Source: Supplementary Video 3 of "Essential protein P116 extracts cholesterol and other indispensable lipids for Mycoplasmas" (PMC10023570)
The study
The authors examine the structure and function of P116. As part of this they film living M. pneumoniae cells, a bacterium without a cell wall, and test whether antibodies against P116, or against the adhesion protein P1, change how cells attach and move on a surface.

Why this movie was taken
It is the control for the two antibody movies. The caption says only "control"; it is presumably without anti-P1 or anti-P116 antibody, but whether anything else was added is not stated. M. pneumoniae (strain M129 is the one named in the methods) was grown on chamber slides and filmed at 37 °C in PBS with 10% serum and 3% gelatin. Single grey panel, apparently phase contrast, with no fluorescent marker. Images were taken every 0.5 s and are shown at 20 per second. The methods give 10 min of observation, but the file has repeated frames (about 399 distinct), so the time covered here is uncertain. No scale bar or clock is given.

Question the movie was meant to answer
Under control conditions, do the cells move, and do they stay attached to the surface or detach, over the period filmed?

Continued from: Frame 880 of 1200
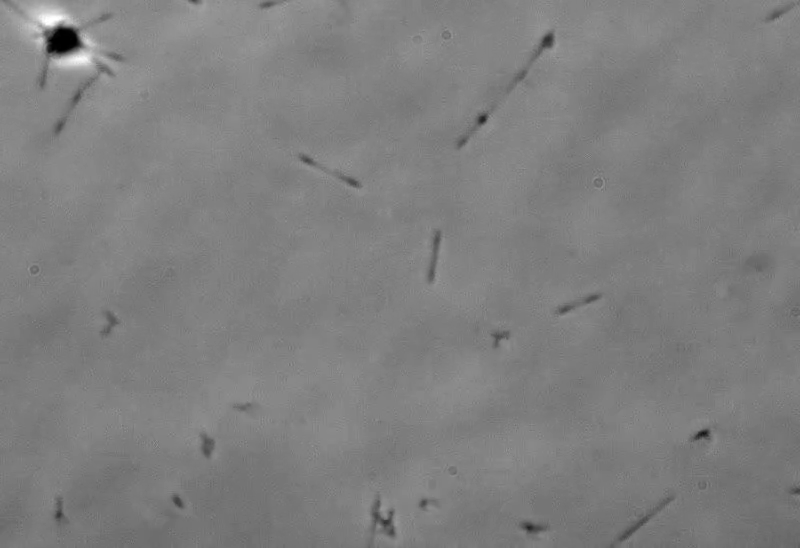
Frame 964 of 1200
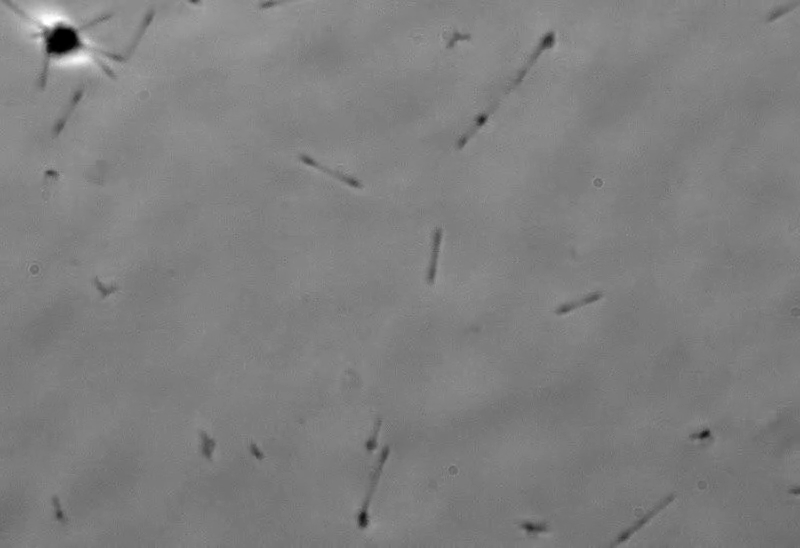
The gliding cells are still crossing the field and exchanging partners, but a long-held site at the lower edge is now breaking up. The three-armed body makes the longest clear run: it passes the rod, reaches the lower end of the longest linked body, crosses over that body and emerges beyond it. It keeps its arms throughout and displaces neither, so its parts are firmly joined, whether it is a cluster or one branched cell.

The arched body leaves over the lower edge. From the cluster crowded against the held cell there, a pronged group glides off, turns back and stops just above. A slender cell passes close by and leaves over the same edge. Then a dense end moves up out of the crowded site, trailing a thin straight filament to the dense body left behind, until the two ends lie more than two short-cell lengths apart. It is probably the held cell gliding off while its tail stays caught; the shape mimics division, but growth could not be that quick.

The short cell beneath the aggregate curls at the tip of a radiating cell, then straightens outward and stays. The paling slender cell at lower left turns upright, loses focus and gives way to a drifting halo while its neighbour stays sharp, so it probably released; a similar cell soon touches down again nearby and is lost too. Near the left edge, a small body becomes sharp and may be settling.

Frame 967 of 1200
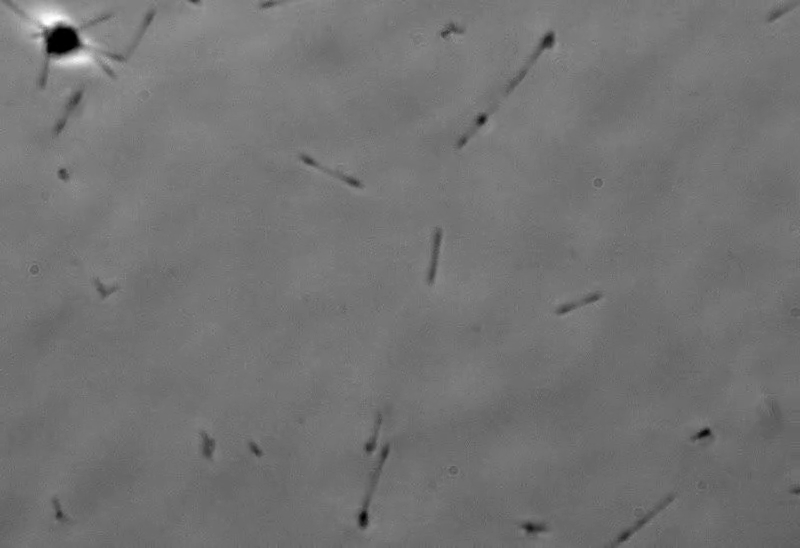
Movement over this very short step is mostly turning and flexing, while the anchored cells stay fixed. The small body near the left edge, which I thought might be settling, shifts about its own length and changes from a flat outline to a compact, rounded one. It stays in focus, so it is at or near the glass. It may be tilting up on one pole, though a loosely held cell tumbling in the medium would look similar, so firm attachment is not yet shown.

The three-armed body beyond the longest linked body shifts only slightly but refolds its arms into a tighter arch, which weakens the idea that its parts are rigidly joined. Either they pivot at flexible contacts or one wall-less cell is bending. The dense short cell at lower right swings to a new angle almost in place, probably around a surface contact.

Two faint, blurred bodies vanish and another appears elsewhere, fitting unattached cells passing overhead. No anchored cell detaches.

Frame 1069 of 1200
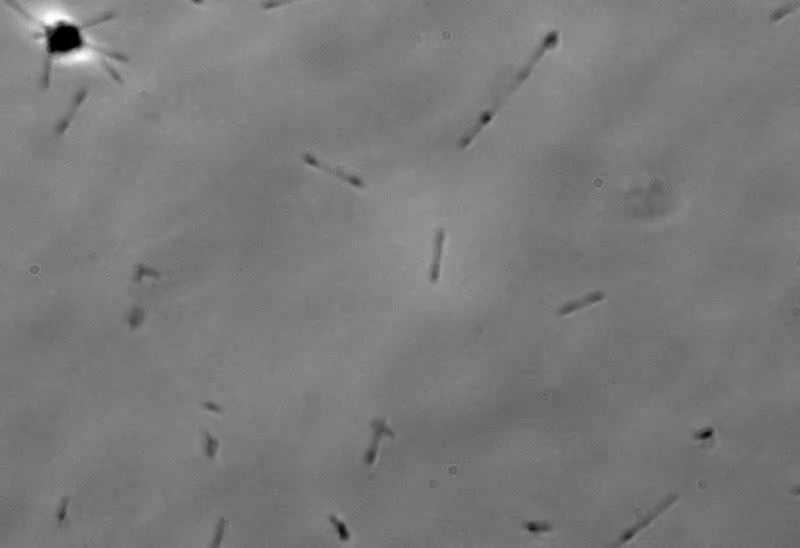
The attached cells glide, turn and stop while an unattached body above them simply drifts. The long outline at the lower edge keeps its length for a while beside the group that had stopped above it, which now looks like one tapered rod. Then the thin filament parts. A haloed body drifting in from the left darkens over the site at just that moment and moves on toward the upper right, so it may have knocked the link loose, or only passed by.

Once free, the upper end shortens into a slender cell, hooks over the tapered rod to form a T, and then swings round and round beside it, flicking in and out of focus. It behaves like a cell tethered by one end, with the rest loose in the medium. The dense lower part creeps off toward the lower edge.

In the lower left field, a short cell glides around the bent held cell and then stays above it, so its adhesins can probably hold it as well as move it. The cell that transferred to the aggregate leaves, so that contact was temporary too. The small body near the left edge elongates and keeps gliding in focus before I lose track of it, which favours settling. The three-armed body glides out over the upper edge. The rod, linked bodies and aggregate keep their places.

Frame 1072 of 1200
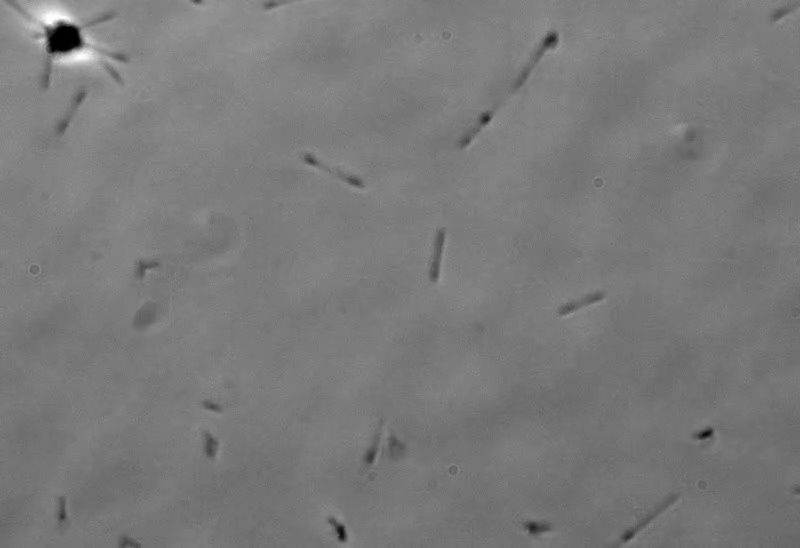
The contacts on the surface keep loosening while the long-held cells stay fixed. The T in the lower middle field opens again: the tethered cell swings to one side and blurs, while the tapered rod beside it stays clean and in place. The blurring is local and has come and gone through many swings, so the cell is probably still pinned at one end with the rest tilted off the glass; full release is not shown.

Below the bent body near the left edge, a rounded body gives way to a sharp, slender cell touching that neighbour, then to a pale, blurred oval back below it. If this is one cell, it is probably tumbling or swinging on a weak attachment rather than gliding; a second cell passing by could look similar.

The haloed body continues toward the upper right, fitting drift in the medium, and another faint one appears above the bent body. A slender cell at the lower edge leaves view, so its fate is unknown. The rod, linked bodies and aggregate hold.

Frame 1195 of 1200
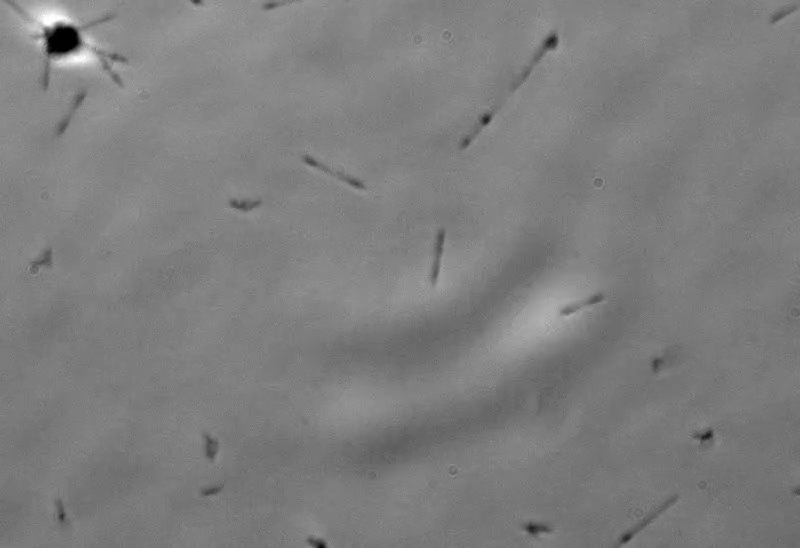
The control population is still motile at the end, but with fewer gliders in view, and holding proves reversible. In the lower middle field, the tapered rod that had stood beside the tethered cell swings flat and glides away, dense end in front, until it leaves over the lower edge in focus. It resumed gliding rather than detaching. The tethered cell goes on swinging about the same place without it, so its anchor was on the glass. It then comes fully into focus and glides upward with its dense end leading, but abruptly becomes a pale halo that drifts off while fixed cells stay sharp. This is the clearest release in the movie.

A short cell traces a smooth half-circle around the bent held cell, from above to below it, while that cell stays put. This curved path again favours self-driven gliding over flow. The bent body near the left edge keeps changing shape as it advances toward that edge. To its right, a body sharpens where there had been only haze, then stays in focus while turning and creeping, so it has probably settled. A small pronged glider crosses the held body beneath the aggregate and loops back among the radiating cells, displacing none of them.

A large out-of-focus shadow passes without shifting the rod or its right-hand neighbour. The linked bodies and aggregate also hold; none of them visibly divides.

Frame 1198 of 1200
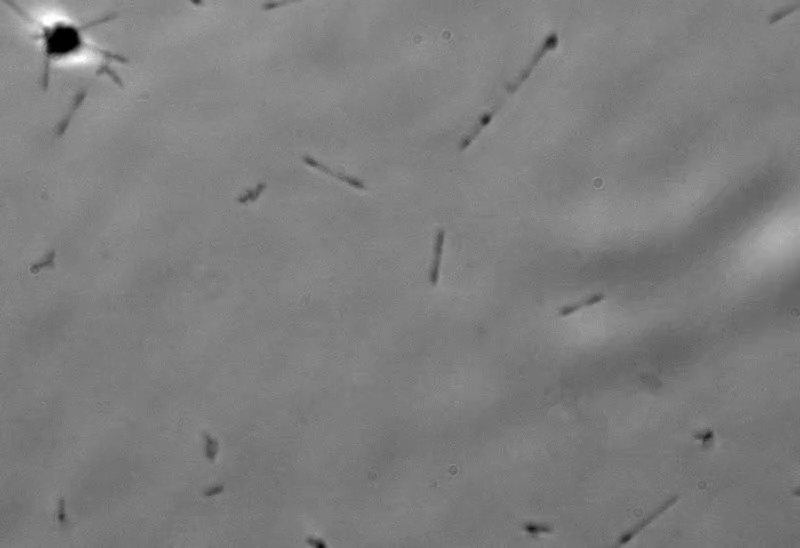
The last short step shows the same mix of gripping and flexing. The body that I thought had settled to the right of the bent body near the left edge swings from nearly flat to a steep diagonal, shifting by less than its own length. It stays sharp, so it is probably pivoting on a surface contact, which supports settling. The bent body itself refolds into a slimmer outline almost in place. Beside the aggregate, the pronged glider that had come in among the radiating cells bends and works its way between two of them; the radiating cells themselves keep their places, so the clump is not loosening.

To the right of the rod, a small, partly sharp body fades abruptly to a displaced smudge while the nearby anchored cell stays crisp. Refocusing cannot explain that; it was probably loosely held or tumbling in the medium, so this is not clear release of an attached cell. The large shadow moves on toward the upper right without shifting the anchored cells, fitting an object drifting above the glass. The rod and linked bodies still hold.

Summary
*Mycoplasma pneumoniae* is known from other work to glide using P1-containing adhesins, which repeatedly grip and release sialylated sugars. This population split into short gliders and mostly longer, anchored cells. At one image per 0.5 s, the 1200 frames would cover 10 min, as the methods state; gliders advance steadily from frame to frame, so heavy frame repetition and a much shorter film are unlikely, though the timing is not certain. On that scale gliders cover roughly a third to a half of a short cell's length per second, in line with the reported maximum of about half a cell length (PMC4923136). By frame 151 (about 75 s), short cells followed turning, opposing paths past fixed neighbours. A light flicker at frames 163–171 may mark a mock addition, and gliding continued through it. Contacts formed and broke throughout: two touching cells parted at frame 277 (about 2.3 min), separate cells made and broke a dumbbell before frame 676, and a second thin link snapped soon after. From about frame 830 (7 min), cells appeared to settle from the medium, although some were soon lost. The held site at the lower edge broke up from about frame 933. The rod, linked pair and aggregate stayed. Gliders in view fluctuated, and at the end were about half as many as at the start.

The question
The movie answers this largely. Movement is clear: many control cells glide in focus, turn independently and pass fixed neighbours (frames 151–172, 523 and 1069–1195). Attachment is also clear for the rod, linked bodies, aggregate and several smaller held bodies, which keep their places in frames 1, 277, 826, 964 and 1198. Some gliders and loosely held cells do probably detach: a focused cell turns into a faint, drifting streak or halo while its fixed neighbours stay crisp (around frames 271, 339–347, 867, 903 and, most clearly, 1165). No rod or linked body was seen lifting off. A few releases in a mostly attached, motile population fit a later study with the same kind of assay, where most controls with gelatin stayed attached and motile, and cells without gelatin often let go (PMC11984735). The fall in gliders could reflect release or gliding out of view. In the anti-P1 movie hardly any short movers remain in late frames, whereas here several still glide at the end; one field of each cannot give the size of an antibody effect.

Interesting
First, short cells move while most long ones hold. Long cells may have opposing poles, or may pause during division. The pattern is fairly clear here, but its cause is a guess. Tracking cells with labelled P1 and a fluorescent attachment-organelle protein would test it.

Second, the longest body's two dense parts move apart by about a sixth, gradually between roughly frames 150 and 750, then stay nearly level. The linked pair does not lengthen and the scale of the field holds to about one per cent, so the change is real. It could be slow pulling by one pole, stretching or early division; I am unsure of its cause. Longer filming with DNA and organelle labels would separate these.

Third, separate cells form dumbbells, chains, side arms and long filaments that later part (frames 277, 523, 587, 688 and 1006). Shape alone therefore overcounts division. I am confident that contacts mimic it, but not about what binds them. Mixing two differently labelled strains would identify contacts; adhesin mutants could test the binding.

